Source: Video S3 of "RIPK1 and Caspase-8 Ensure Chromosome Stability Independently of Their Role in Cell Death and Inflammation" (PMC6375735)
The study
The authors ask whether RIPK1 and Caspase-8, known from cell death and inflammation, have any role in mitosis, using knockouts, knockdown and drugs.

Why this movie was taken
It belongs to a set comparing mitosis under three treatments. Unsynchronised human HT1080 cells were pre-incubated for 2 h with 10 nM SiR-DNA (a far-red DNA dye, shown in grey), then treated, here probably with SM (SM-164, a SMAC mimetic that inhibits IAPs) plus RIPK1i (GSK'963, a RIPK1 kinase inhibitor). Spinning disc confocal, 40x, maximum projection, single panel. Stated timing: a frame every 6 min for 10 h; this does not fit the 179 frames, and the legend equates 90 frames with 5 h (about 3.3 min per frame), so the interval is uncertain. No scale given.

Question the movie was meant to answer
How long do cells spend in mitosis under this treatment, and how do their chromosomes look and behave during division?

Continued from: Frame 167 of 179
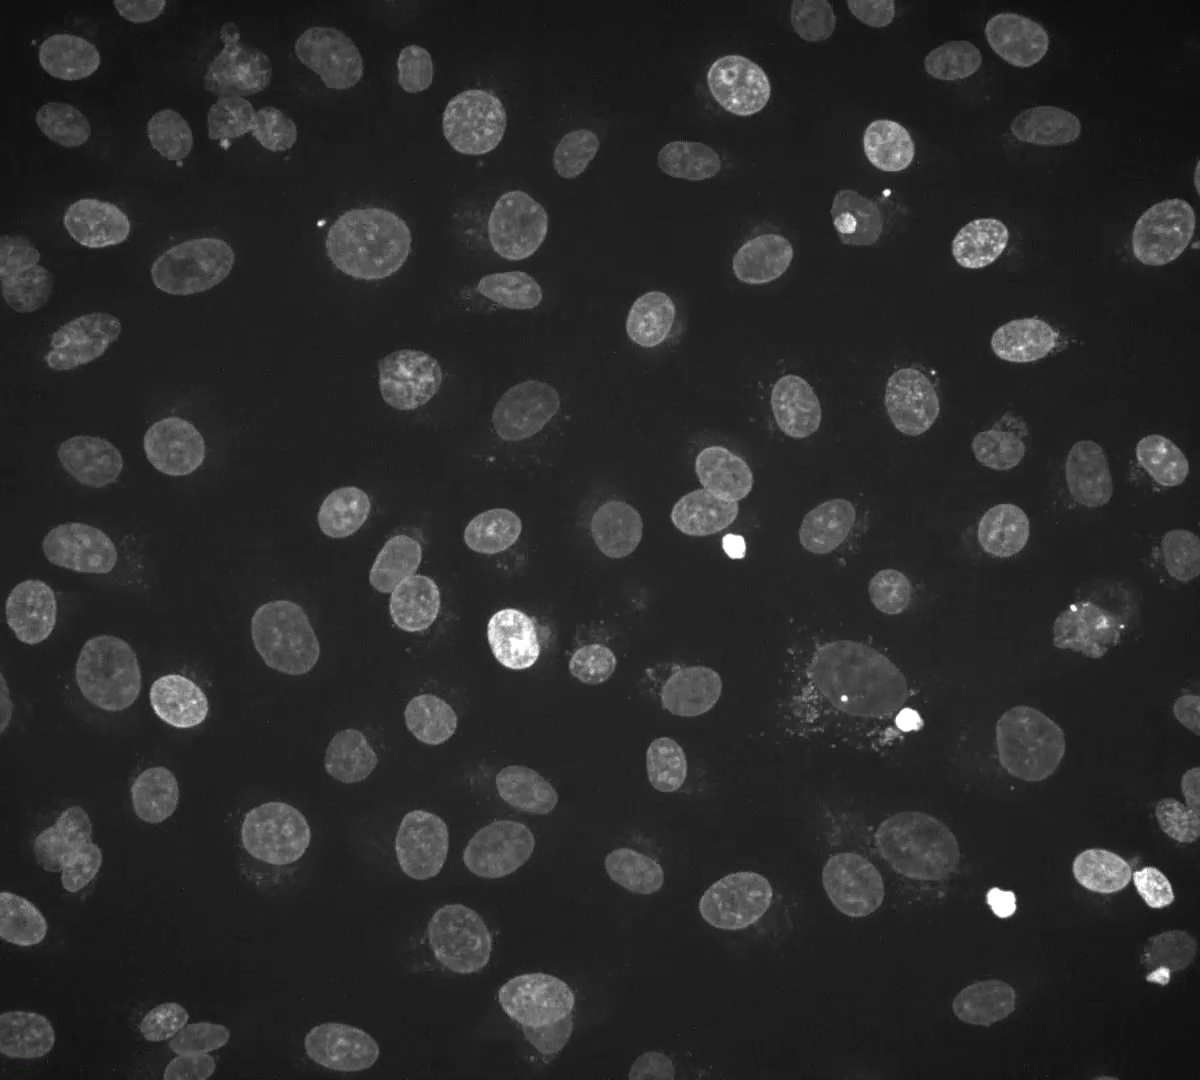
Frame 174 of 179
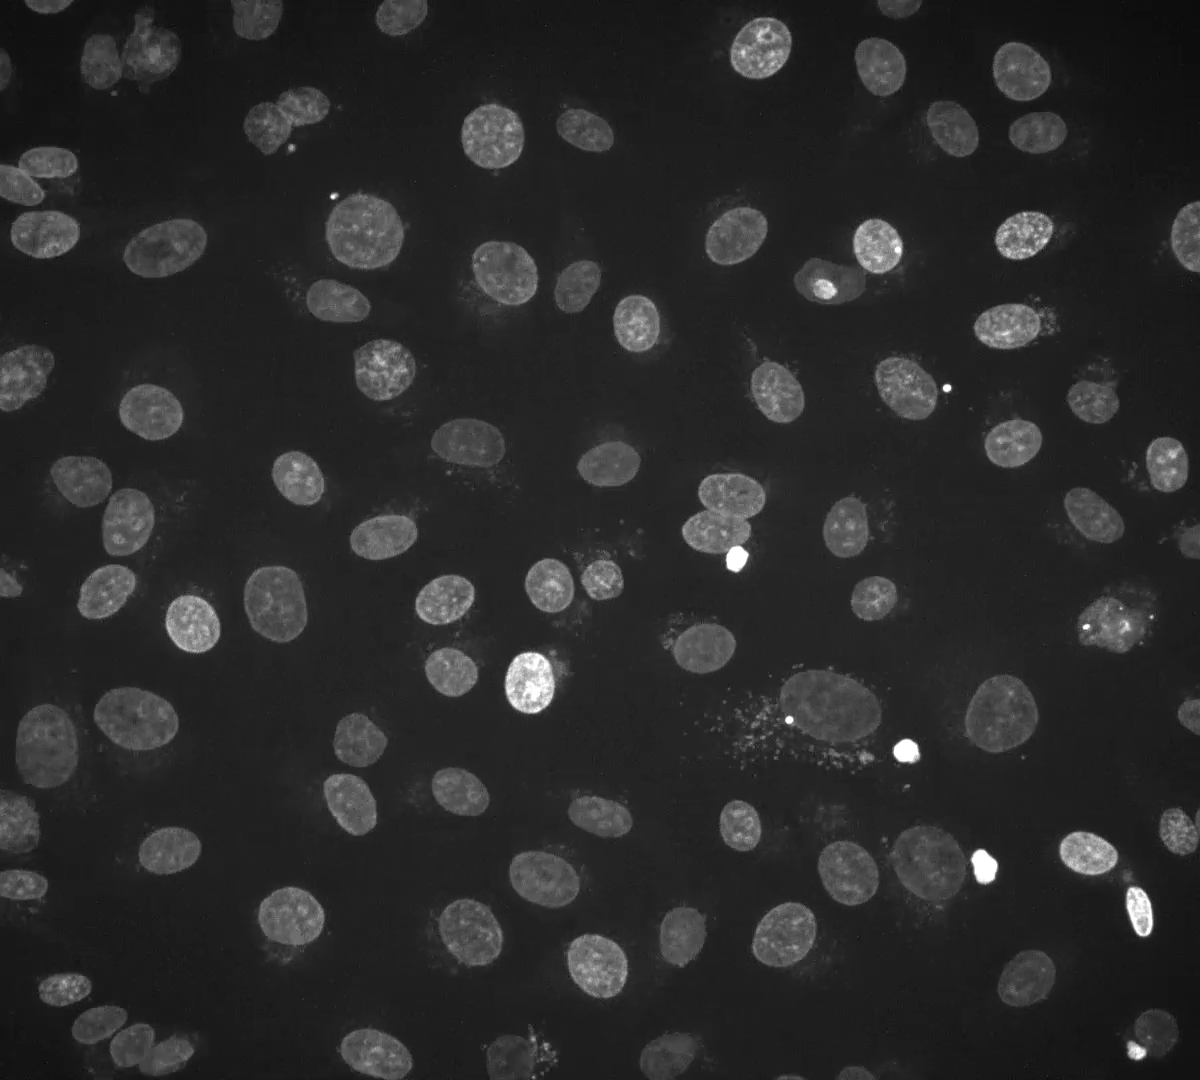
The population stays in interphase: cells migrate and change neighbours, but no nucleus enters mitosis. The entry gap since frame 117 reaches 57 frames (188 or 342 minutes), with its cause still unresolved. Two touching or overlapping pairs come apart by about frame 171, so those nuclei probably belonged to separate cells.

The latest failed-division nucleus remains single and ragged with puncta on it, and the upper-edge nucleus keeps its lobe. Neither defect is being repaired.

Near the field edge, a small bright nucleus leaves its partner and narrows to a dense ellipse by 173–174. Turning edge-on or squeezing would explain this, though early pyknosis is possible; it has not fragmented.

In the large faint cell, the puncta spread out to one side of the nucleus, consistent with organelles in its cytoplasm. Its small bright body stays with it, but the large remnant has come clear of the nucleus, weakening my engulfment reading. The remnant on the dim angular nucleus moves with it, still favouring uptake or adhesion. I see no clear death.

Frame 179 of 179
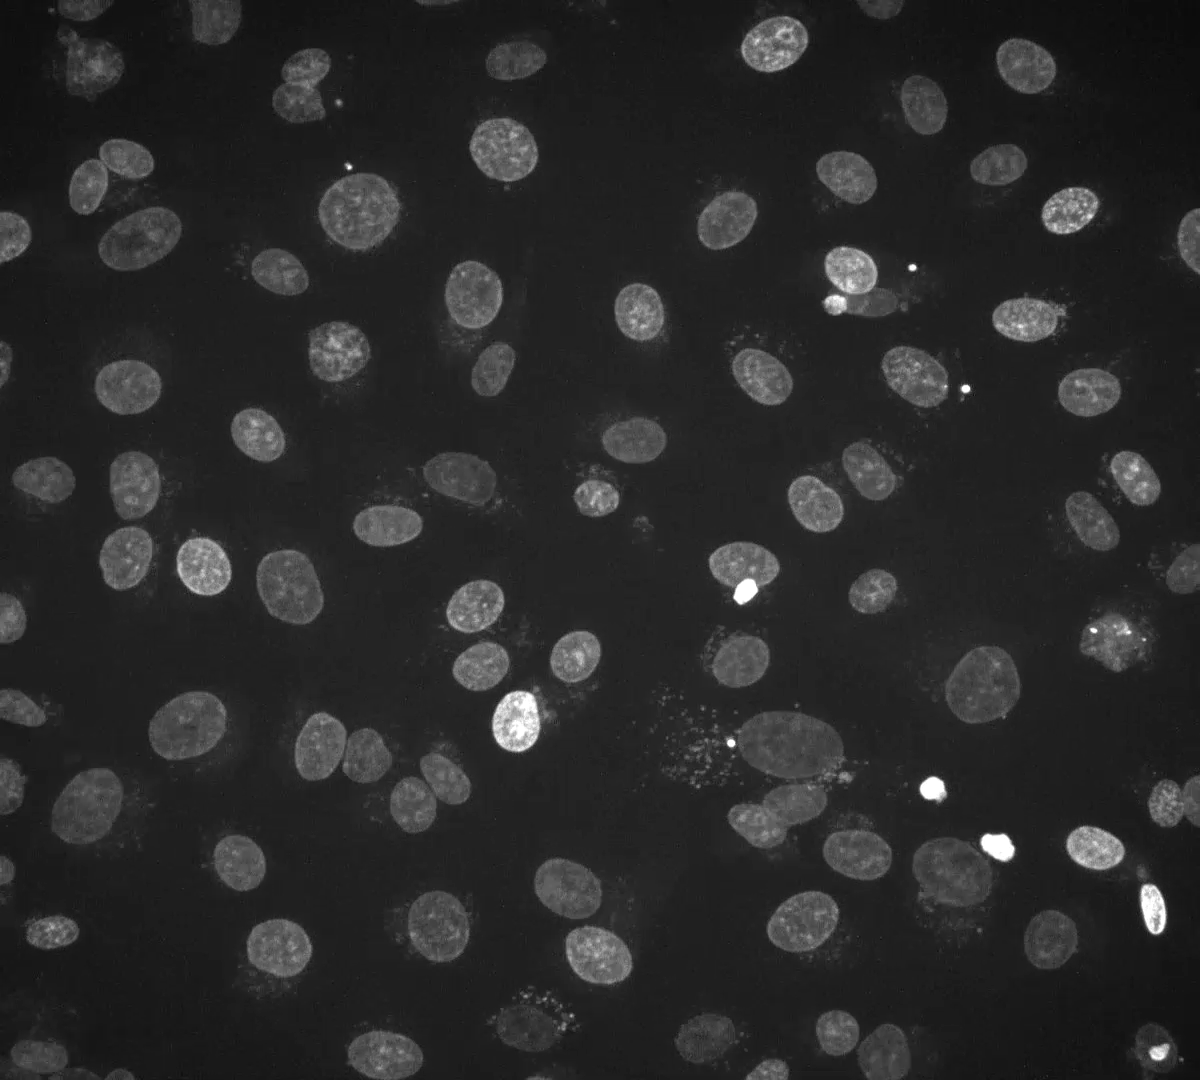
The film ends with the population in interphase: cells migrate and re-sort, but none enters mitosis. The entry gap since frame 117 reaches 62 frames (about 205 or 372 minutes), its cause unresolved. The touching pair beside a dead remnant parts by 177, and two nuclei of unlike brightness meet and overlap, so contact here reflects motility rather than sisterhood.

The dense ellipse at the field edge stays narrow and mottled without fragmenting, which favours a squeezed or edge-on nucleus over pyknosis. The remnant on the dim angular nucleus shifts to its edge under a neighbour, leaving uptake unproven. The large faint cell keeps its puncta and small bright body. I see no clear new death.

The latest failed-division nucleus is still single and ragged, and the upper-edge one is still lobed. Overall, divisions timed to anaphase were prompt, about 4–8 frames, with one slow exit of about 17. Four cells ended mitosis with one nucleus holding roughly the whole replicated DNA, two of them after a visible bridged anaphase, and a fifth is likely. The defect lies in separating and dividing the chromosomes rather than in reaching anaphase, and dye, light or treatment could each cause it.

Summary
HT1080 cells condense duplicated chromosomes, align them on a spindle and separate them once the checkpoint is satisfied; SiR-DNA shows only the DNA. Times are given for 3.3 or 6 min per frame; 3.3 is likelier, since 179 frames then fill the stated 10 h. Nearly all cells began in interphase. Ten entered mitosis by frame 57 (3.1 or 5.7 h). The first divisions were clean; then came a thin bridge (45–49), brief necks (51, 63) and outright failures. An edge cell pulled apart at 57 through broad chromatin and recoiled into one multi-lobed nucleus, and its neighbour left mitosis as one mass. After a lull, two cells entered near frame 89 and others near 108 and 117. One near 89 reached anaphase at 96 with strands joining both masses, snapped back at 97 and became one cleft nucleus; the other left view. The cell of 108 probably did the same before leaving the field, and that of 117 decondensed undivided by 134. No entry was seen after 117 (6.4 or 11.6 h); cells kept migrating to the end. Bright remnants moved between cells, but I saw no clear new death.

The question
This movie answers partly. Time in mitosis was short: nuclear breakdown to anaphase took 4–8 frames (13–26 or 24–48 min) in most cells. The slowest exit took about 17 frames (56 or 102 min; 117–134), and none showed sustained arrest. Segregation was poor: four cells (exits near 58–65, 97 and 134) kept one nucleus with about 1.0–1.3 times their pre-mitotic DNA signal, whereas daughters of two-daughter divisions held about 0.5–0.75, and a fifth is likely. Two failures followed a visibly bridged anaphase, so the checkpoint had been satisfied. The companion film listed first, presumably DMSO, also has a bridged division whose halves rejoin (its frames 76–100) and two cells condensed for over 40 frames, so these defects cannot be credited to the treatment. Uncertain treatment order and few cells prevent any claim about drug effects on duration or fidelity.

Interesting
1. Failures cluster late: none of the six divisions reaching anaphase before frame 50 failed, but at least four later ones did. SiR-DNA causes dose-, time- and light-dependent bulk chromatin bridges that obstruct segregation and cytokinesis, including about 15–21% of cells at 20 nM for 2 h (PMC10509460); this film used 10 nM. I am fairly sure of the trend, moderately of the dye as cause; drug exposure also lengthens with time. Test: H2B-fluorescent protein without dye, low light, all three treatments.

2. Mitotic entry stopped after frame 117, while the film listed first shows entries near its frames 130, 144 and 150. Dye damage can reduce entry without lengthening mitosis, though shown at 250 nM or more (PMC5962532); treatment, light or chance are alternatives. I am sure of the gap, unsure of the cause. Test: FUCCI, γH2AX and p21 staining, with dye-free and vehicle controls.

3. Perinuclear puncta became more evident (compare frames 1, 101, 136 and 179), notably around large faint nuclei, and they also appear in the film listed first. They could be dye in lysosomes, ingested DNA or cytosolic DNA; their identity is a guess. Test: LAMP1 co-labelling, an independent DNA antibody, and cGAS imaging.

